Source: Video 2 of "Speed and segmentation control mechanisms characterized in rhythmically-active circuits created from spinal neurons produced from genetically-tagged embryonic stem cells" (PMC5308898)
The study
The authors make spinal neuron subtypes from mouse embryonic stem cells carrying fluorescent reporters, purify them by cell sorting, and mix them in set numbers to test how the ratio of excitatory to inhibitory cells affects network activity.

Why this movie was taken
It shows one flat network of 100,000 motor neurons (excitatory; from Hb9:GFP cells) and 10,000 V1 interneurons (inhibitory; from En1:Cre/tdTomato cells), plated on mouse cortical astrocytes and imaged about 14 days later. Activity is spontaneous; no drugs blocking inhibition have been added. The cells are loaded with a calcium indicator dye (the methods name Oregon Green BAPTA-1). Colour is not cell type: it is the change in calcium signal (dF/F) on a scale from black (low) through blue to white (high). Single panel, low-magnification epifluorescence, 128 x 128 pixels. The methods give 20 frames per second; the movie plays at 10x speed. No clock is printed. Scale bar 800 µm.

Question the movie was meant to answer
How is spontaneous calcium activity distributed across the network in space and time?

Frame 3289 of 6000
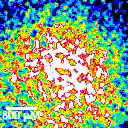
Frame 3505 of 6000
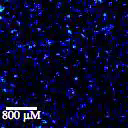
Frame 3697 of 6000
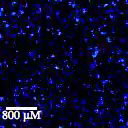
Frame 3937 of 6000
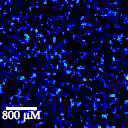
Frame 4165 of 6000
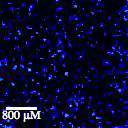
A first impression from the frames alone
A near-regular rhythm of about 10 s hides inside an apparently irregular record, and one of its beats is only local. The notes conclude that there is no fixed rhythm. Between the bursts at frames 3289 and 4981, however, the recorded events are 3289, 3521, 3711, 3911, 4181, 4351, 4581 (left side only), 4789 and 4981. Their intervals are about 11.6, 9.5, 10, 13.5, 8.5, 11.5, 10.4 and 9.6 s, a mean of 10.6 s with a coefficient of variation near 0.15. Intervals between events before frame 3289 range from 2 to 16 s. Across the whole movie, 10 of the 23 intervals between bursts covering about half the field or more fall between 8 and 10 s. The regional event at frame 5501 also comes 9 s before the burst at 5681, which comes 9.5 s before 5871. Inference: a slow recovery process, such as refilling of transmitter stores or decay of an afterhyperpolarisation, may set a beat that continues even when a burst fails to spread, so V1 inhibition or local wiring would control burst size more than timing. The epoch was picked after the fact, and event times come from samples half a second apart.

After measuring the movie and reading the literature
No lasting ten-second rhythm in irregular network bursts
Nine bursts in the middle of this movie are fairly evenly spaced at about ten seconds, but only 1 of 12 local events keeps such a beat and the record as a whole has no preferred period, so this is best read as one even stretch of irregular firing, although a brief regular spell cannot be excluded.

Full-rate timing, replicate networks and cellular cause could not be tested: only every tenth frame of one recording is available.

Motor neuron networks seeded with a few V1 inhibitory cells fire bursts that sometimes fill the field and sometimes stay in one patch. The first reader proposed that a ten-second beat underlies this and continues when a burst fails to spread.

The description holds. All nine bursts from 3291 to 4981 are there, their eight intervals vary by only 15%, and the burst at 4581 is confined to the left. No clear additional burst appears between them.

The hidden beat does not hold for the record. Only 1 of 12 local events, 4581 itself, has a beat-like gap on both sides, against about 3 expected from shuffled labels. Gaps from a local event to the next wide burst scatter from 2 to 13 s. Neither pooled nor wide bursts show a preferred period (p = 0.29, 0.85). Among wide bursts 10 of 23 gaps are 8-10 s, a borderline excess (p = 0.02-0.06) that disappears when local events are pooled in (p = 0.86), although failed beats should have sharpened it. The same interval test found simulated full-record beats in over 99% of trials.

The even spell itself is harder to dismiss. An equally regular run occurs in about 5% of shuffled records after allowing for window length and detection threshold (p = 0.046; 0.048 and 0.059 for window alone). Yet it needs the single event at 4581 (variation 39% without it) and ends where local events fall 3.5 s before its start and 2.5 s after its end; including them gives 28-38%. I read it as a selected stretch, with a brief regular spell possible.

What survives is ordinary. Pooled bursts avoid following each other closely (p = 0.0016 against Poisson with a dead time), though wide bursts alone do not show this (p = 0.13). Recovery after a burst is an inferred cause; burst size does not track the preceding pause.

With inhibition blocked in the same network, 0 of 15 intervals between network bursts lay in the 8-13.5 s range (one was 14 s; 1 of 17 if a weak local event is counted), and bursts clustered with long gaps of 29-43 s. This single pair does not settle whether inhibition affects timing, since the paper's averages show little effect on frequency.

The paper already describes and plots irregular motor neuron bursting and V1 effects on size more than frequency. Adaptation-set intervals are known from models.

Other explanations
(a) A persistent beat that keeps time when a burst fails to spread (about 4%). For: 4581 sits 11.5 s after and 10.5 s before its neighbours. Against: 1 of 12 local events does this; gaps from the last local event to the next wide burst are 2, 3.5, 5.5, 5.5, 9, 10.5 and 13 s (CV 0.57, n = 7); pooling local events removes the 8-10 s preference. 
(b) A transient regular spell from about 3291 to 4981 (about 14%). For: corrected p 0.046-0.059. Against: one epoch, defined afterwards, absent at thresholds 0.06 and 0.4. 
(c) V1 inhibition sets size, not timing. Cannot be settled here. Against, in one pair of movies: with inhibition blocked, 16 bursts, mean interval 18.1 s, CV 0.86, against 25 wide bursts, 12.5 s, CV 0.58. Recording order is confounded and Video 3 is scaled to saturation. For: the paper's averages show little V1 effect on motor neuron burst frequency. 
(d) Recovery setting burst size: amplitude against preceding interval rho 0.26, p = 0.12 (all) and 0.16, p = 0.47 (wide); no support. 
(e) Sampling or display artefact: no duplicated frames; brief local events between half-second samples could be missed, which might add events inside the epoch.

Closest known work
Nearest: PMC5308898 (source, opened): same network; irregular motor neuron bursting, local bursts, V1 effects on amplitude more than frequency. Differs: no test of a hidden beat. 
PMC5808224 (opened, passages): model in which recovery from spike-driven adaptation sets interburst intervals in cultured networks without needing inhibition or plastic synapses. Same idea as the proposed slow recovery; differs in being a model of synchronized bursts. 
PMC6742722 (opened, passages): cortical cultures; cites steady intervals of about 7 s and inhibition shaping spatial and temporal pattern. Different tissue and method. 
PMC7198714 (opened, passages): bursts in cultured spinal slices; no local-phase test in the passages read. 
Search openings only: PMC3704913 (near-periodic bursts in cultures), PMC8855656 (pump and h-current control of episodic rhythms). 
Left as new: nothing established; only an unreplicated even spell.

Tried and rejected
Lower thresholds (0.045, 0.06) add near-noise flickers inside the epoch (3371, 3611, 3981, 4081, 4411). Maps show no clear patch except possibly a weak top-edge signal at 4081, so I did not count these as refuting events. A top-edge patch at 4591, half a second after 4581, was merged with it. Period search, preferred-interval test, amplitude-interval correlations and local-to-wide gap comparison (Mann-Whitney p = 0.21) gave no support for a beat. Block trains have CV 0.39-0.76, so no location hides a clean rhythm. Video 3 at low thresholds yields many noise peaks (47 to 73 events) and was not interpreted there. A check returned nothing and was rerun as a check.

